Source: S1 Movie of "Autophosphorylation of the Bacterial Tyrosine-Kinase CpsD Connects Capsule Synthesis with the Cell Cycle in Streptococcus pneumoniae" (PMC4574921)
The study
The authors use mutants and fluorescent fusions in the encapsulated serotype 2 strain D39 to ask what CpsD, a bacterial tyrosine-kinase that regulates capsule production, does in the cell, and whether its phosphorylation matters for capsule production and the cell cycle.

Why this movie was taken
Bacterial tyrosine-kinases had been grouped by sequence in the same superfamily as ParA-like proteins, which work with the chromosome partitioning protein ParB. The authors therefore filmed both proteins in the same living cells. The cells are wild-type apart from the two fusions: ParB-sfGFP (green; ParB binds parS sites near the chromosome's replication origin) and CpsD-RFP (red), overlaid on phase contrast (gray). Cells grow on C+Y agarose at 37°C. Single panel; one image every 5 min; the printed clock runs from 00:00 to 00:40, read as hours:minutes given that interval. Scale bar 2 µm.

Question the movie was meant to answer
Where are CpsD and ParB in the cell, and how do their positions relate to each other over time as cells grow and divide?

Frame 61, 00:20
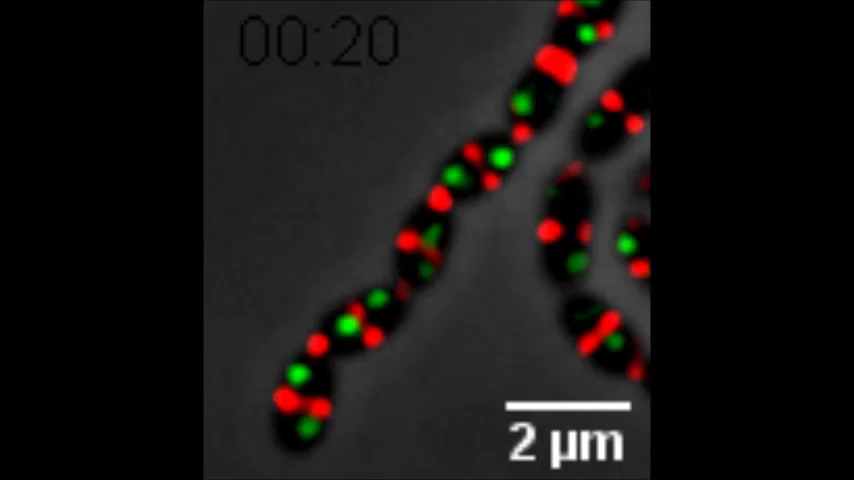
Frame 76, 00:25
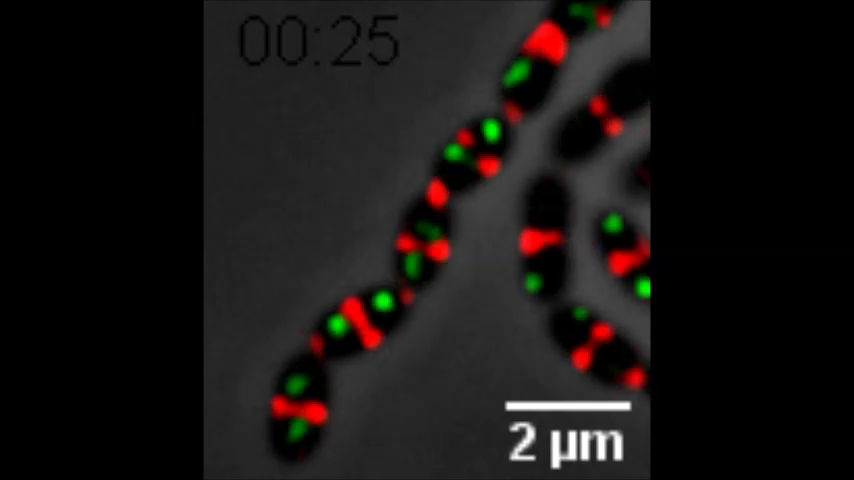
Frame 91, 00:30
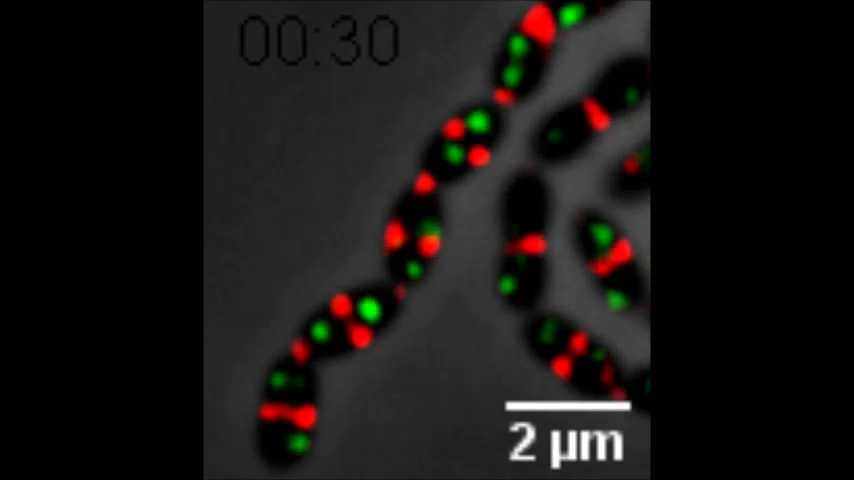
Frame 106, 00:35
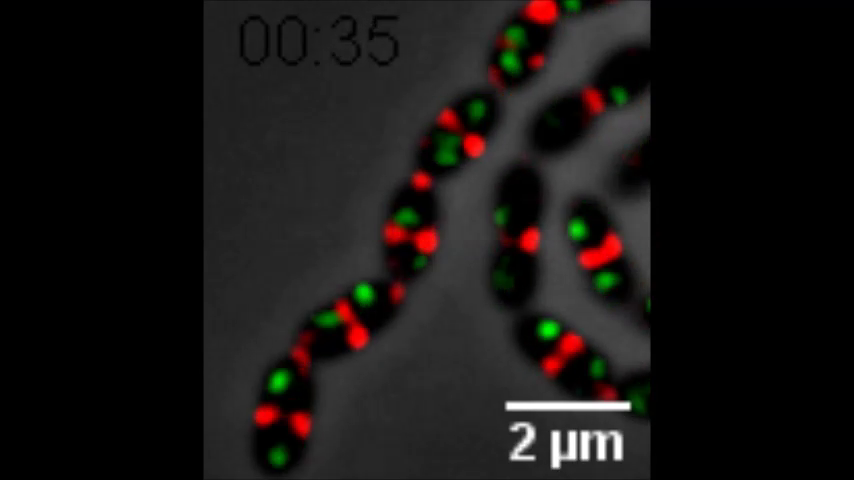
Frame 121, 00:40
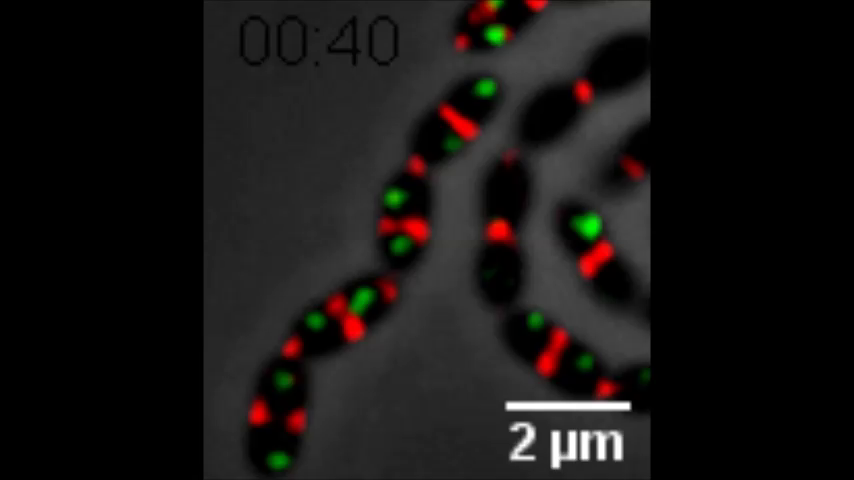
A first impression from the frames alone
Neighbours with little or no visible ParB close their septum without visible daughter CpsD sites. Seen: in the vertical neighbour CpsD goes from two flank spots to a band and then a compact spot by 00:40, while its upper half shows almost no ParB throughout (a faint patch at 00:35) and neither half shows equatorial CpsD. The pair above also has a compact septal CpsD spot at 00:40 with no clear ParB or daughter CpsD. In the followed chain, daughters already had CpsD while the old band was still closing. Inference: cells with few or unfocused origin complexes may be late in founding new CpsD sites, or may differ in ParB expression or DNA content. The notes attributed missing ParB to focus, but septal CpsD stays sharp in the same cells, so focus alone is a less complete explanation.

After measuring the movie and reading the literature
One pair divides without visible daughter CpsD
In one pair of pneumococci at the edge of the movie the dividing wall pinches shut before any capsule-kinase signal is visible at the two daughters' next division sites, but this is one pair, seen for no time afterwards, and the movie cannot show whether weak ParB has anything to do with it.

What cannot be tested comes first: there is no second movie, DNA marker, z-stack or ParB depletion, so why a cell lacks a signal here is open. What remains is one pair of cells.

A dividing pneumococcus normally prepares its daughters' division sites before the present septum is finished, and the source paper says CpsD does so too. The first reader saw two neighbours beside the chain that seemed not to, and suggested that weak ParB delays CpsD. I separated the channels and measured waist width, ParB foci and CpsD in nine real images.

The two neighbours differ. The vertical one shows no daughter CpsD by 00:40, but its waist is still open at 0.46 of cell width. Chain halves gained clear CpsD anywhere from 0.79 or earlier to 0.27, so it is not demonstrably late. It also had ParB: a clear focus in the lower half from 00:15 to 00:30 and one in the upper half at 00:35.

The pair above is the exception. Its waist closes at 00:40 with visible CpsD in 0 of 2 halves, whereas 6 of 6 chain halves had it before closure. ParB was visible in both halves at 00:30 and, one faintly, at 00:35, and gone in the last image.

Does ParB matter? At matched waist width, halves with brighter ParB had more daughter CpsD: Spearman 0.59, p = 0.04, 12 halves from 6 mothers. That favours the first reader. But sister halves are not independent, and the trend separates chain from neighbours; within the six chain halves it is -0.43. One chain half had bright ParB in 8 of 8 images and gained clear CpsD only at 00:35, and one neighbour half with ParB 249 had none at ratio 0.65. The movie cannot decide.

Could the missing CpsD be a display effect? Background is clipped to zero and this pair's septum is dimmer. Yet scaling chain sites to its brightness leaves 8 of 9 visible, so dimness alone is insufficient. Phase edges show no gross defocus. I favour stage differences plus dropout from one clipped plane (about 60%, inferred), with a real CpsD lag in this pair the main rival.

Fig 9A shows this field, stops at 35 min and does not discuss the neighbours. The nearest related work has division proteins reaching the next site at staggered times (PMC6386697). The exception was not found in the passages read, but one pair at the last time point is weak evidence. Unclipped z-stacks for 10-15 min after closure would decide.

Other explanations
1. A real lag of CpsD recruitment in one pair, not caused by ParB. About 22%. For: 0 of 2 halves at closure; scaled chain sites should have been visible; even sisters differ by at least 35 min (C3). Against: one pair, last image only.

2. Low, unfocused or late ParB/origin delays the next CpsD site (first reader). About 13%. For: Spearman 0.59, p = 0.04 over 12 stage-matched halves. Against: that trend comes from chain versus neighbours; within the chain it is -0.43; C3 lower and N4 are counterexamples; ParB was present in both N2 halves at 00:30-00:35. No DNA marker, z-stack or ParB depletion here, so it cannot be tested.

3. Anucleate daughters. About 2%. Against: ParB foci in both halves earlier; anucleate wild-type cells are almost absent in Fig 6B.

4. Bleaching alone. About 3%; may contribute. Total green falls from 785k to 484k, but the cells in view change, and N4 still shows a focus of 249 at 00:40.

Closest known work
Nearest: PMC4574921 (source, opened). Same cells; general pattern of CpsD at old and future sites. Left as new: one pair that reaches closure without visible daughter CpsD.

PMC6386697 (opened, passages): FtsZ, FtsA and EzrA reach pneumococcal equators before septum closure and later proteins follow. Same: staggered arrival at the next site. Differs: no CpsD or ParB timing in the passages read. A late CpsD would be a variant of this known staggering.

PMC8387234 (opened, passages): CcrZ/DnaA; origin position marks future division sites; replication defects go with misplaced FtsZ and anucleate cells. Differs: mutants, no CpsD timing.

PMC11500499 (opened, passages): no ParA in pneumococcus; loss of ParB gives few anucleate cells; RocS is the main factor. Differs: no CpsD timing.

PMC9216600 (opened, passages): septal Wzd/Wze (CpsC/CpsD) need each other and no other cps-operon protein. Differs: no ParB.

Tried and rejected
- N1 as a closed septum: rejected, ratio 0.46.
- Both neighbours as ParB-negative: rejected.
- My earlier view that dimness alone hides N2's sites: weakened, 8 of 9 scaled chain sites stay visible.
- My earlier view that the movie simply opposes a ParB link: corrected. The stage-matched correlation is positive (0.59, p = 0.04, n = 12 non-independent halves), though negative within the chain.
- Gross defocus: not shown by phase edges; fluorescence plane not testable.
- Second-generation chain cells as controls: too early, ratio 0.86-0.96.
- Limits: hand-placed axes, saturated and clipped display; a check took a daughter site for the septum in C1 at 00:10-00:15, corrected by the width minimum in checks.
- Could not be run: DNA stain, FtsZ, z-stack, larger sample, ParB depletion.

